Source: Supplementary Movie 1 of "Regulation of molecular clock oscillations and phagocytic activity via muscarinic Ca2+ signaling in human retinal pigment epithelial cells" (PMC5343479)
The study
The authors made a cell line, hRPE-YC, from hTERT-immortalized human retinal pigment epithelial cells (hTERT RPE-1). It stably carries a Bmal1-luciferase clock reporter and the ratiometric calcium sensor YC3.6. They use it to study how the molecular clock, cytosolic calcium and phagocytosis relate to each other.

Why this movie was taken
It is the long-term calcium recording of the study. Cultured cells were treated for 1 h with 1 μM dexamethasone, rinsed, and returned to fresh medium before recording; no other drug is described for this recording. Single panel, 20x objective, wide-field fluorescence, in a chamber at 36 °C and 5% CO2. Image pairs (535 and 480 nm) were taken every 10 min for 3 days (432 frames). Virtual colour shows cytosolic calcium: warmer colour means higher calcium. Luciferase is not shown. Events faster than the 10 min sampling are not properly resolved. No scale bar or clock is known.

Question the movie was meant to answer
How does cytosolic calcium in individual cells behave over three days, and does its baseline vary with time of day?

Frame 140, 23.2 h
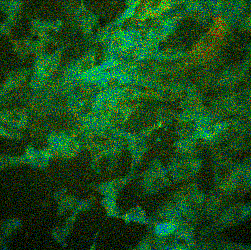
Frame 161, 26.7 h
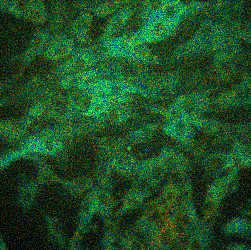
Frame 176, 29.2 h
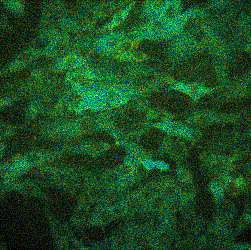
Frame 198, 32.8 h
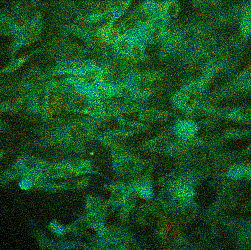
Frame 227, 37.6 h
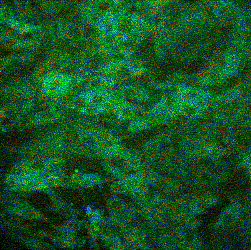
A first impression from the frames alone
Seven-cycle alternation exactly at the sampling limit. The cell is high and low in alternate frames for seven cycles, strongest mid-train, then quiet. To alternate this cleanly, its period must be close to 20 min or a faster period aliased to it, and it must stay stable for about 2 h. Other cells fire irregularly, so one regular oscillator among irregular ones needs explaining. The mid-train maximum could be a real amplitude change or a beat between a faster rhythm and the sampling (inference).

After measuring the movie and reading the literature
One cell's two-hour calcium flicker, true period unknown
One cultured human eye cell really does look high and low in calcium in alternate frames for two hours, but the authors plot this same train, and a picture every ten minutes cannot tell a slow rhythm from faster spiking that is caught only now and then.

First, what could not be done: the cause and true period need imaging every few seconds through such a train, and the raw 535 and 480 nm images are not recoverable from this palette movie. The claim rests on one train in one cell.

The alternation itself is real. The cell is warm in 7 of 7 odd frames from 185 to 197 and cool in all 6 frames between, with a gap of about ten baseline SDs. Red and blue move oppositely in 14 of 14 transitions, although summed brightness also rises 4-16% in the warm frames. A ring around the cell does not alternate, and another area peaks on even frames, so a lamp, focus or frame-order fault is very unlikely. No other cell gave a train longer than nine frames.

It is less clean than described. Unevenly spaced highs flank the train, the cell then falls silent, and the two-frame rhythm holds 86% of the power in frames 185-197 but only 10% in 170-227. Chance is unlikely, not excluded: runs of 13 or more came in 4 of 120 shuffles.

What makes it? The authors show spikes about every 2 min at fast sampling and warn that the 10-min record cannot report spike frequency. A 133 or 109 s train would alternate at 10 min, and phase drift would give the mid-train maximum (inference). This remains my leading reading, but my check weakened it: random fast trains alternate for 13 frames in only 27 to 1 of 6,000 records, depending on regularity, and continuous fast spiking would make about 25% of samples high, against 2.2% in the movie. A true rhythm near 20 min with events over a minute wide produces the train more readily, 315 to 128 of 6,000; narrow spikes at that period give 0 of 18,000. Such wide spontaneous events are not shown in Fig 3B, though agonist responses last minutes (Fig 1) and this cell is high for three frames at 231-233. Neither model by itself gives the silence that follows. I put undersampled fast spiking at 50%, a slow rhythm at 35%, chance at 14%, artefact at 1%. The reader's "must be close to 20 min or aliased" is thus reasonable, but two-hour stability is not shown, and "other cells irregular" is no evidence at this sampling.

The paper already contains the event: the light-blue trace of Fig 3A is this cell, with five peaks of the train and four later peaks matching the movie frames. It is plotted without comment. The nearest paper is therefore the source itself, and what is left is one open question about period.

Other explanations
1. A real slow rhythm near 20 min with transients at least a minute wide, or bursts every 20 min; about 35%. FOR: simulated rhythms of 10-40 min with 1-10 min events gave such trains in 315, 251 and 128 of 6,000 records at CV 0.05, 0.1, 0.2, i.e. far more readily than fast trains. The same cell is high in 3 successive frames 231-233, and 254/256 are again 20 min apart. AGAINST: with spikes as narrow as in Fig 3B (20-30 s) a slow rhythm gave 0 of 18,000, so wide events are needed and none is shown in spontaneous activity in Fig 3B. Carbachol or acetylcholine responses do last minutes (Fig 1A, F), so wide events are possible in these cells. Only 4 of 315 (0 of 251, 0 of 128) simulated slow trains were followed by 12 silent frames, so this too must stop by itself. In other cells lag-2 events are in excess (0.129 vs shuffled 0.087) but so are lag-1 (0.142 vs 0.088): clustering, not a 20-min period.
2. Chance alternation in irregular firing of whatever kind; about 14%. Shuffled data held a run of at least 13 frames in 1/60 (16-frame windows) and 3/60 (24-frame windows) trials; 0/120 reached 15, the observed run with flanking lows. The cell was chosen as the best case.
3. Acquisition, focus, lamp or neighbour artefact; about 1%. Locality, ring control, opposite colours and even-frame events elsewhere speak against it.

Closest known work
Nearest: PMC5343479 (source; opened): same cell and same trace in Fig 3A, fast spikes in Fig 3B. Left as new: only the remark that one stretch alternates strictly, and the unsettled question of its true period.
PMC2917103 (opened, passages): spontaneous calcium spikes in astrocytes have random intervals whose SD scales with the mean; sequences range from irregular to fast and more periodic. Different cell type, no undersampling.
PMC5867311 (opened, passages): same cell line, histamine responses at 6-s sampling; no spontaneous spiking in the passages searched.
PMC6927941 (abstract only): spontaneous slow calcium events up to about 300 s in striatal neurons; broad events, other cell type.
PMC6409003 (abstract only): IP3-mediated oscillations after wounding of corneal endothelium; different trigger.

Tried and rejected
A first alternation detector (9-frame median baseline) cut the target's own train to 9 frames, so its negative was discarded; a 30th-percentile baseline recovered it as 15 frames with flanking lows. A first simulation with hand-picked periods (133 s: 0.55 at CV 0.02) flattered aliasing; random frequencies and a higher detection threshold lowered it, and I cut its probability from 65% to 50%. One run gave no output. Raw 535/480 separation is impossible. Subcellular maps were inconclusive: frame 193 is high only in an arc. Searches for 20-min calcium rhythms in RPE-1 or aliased calcium rhythms found nothing direct.

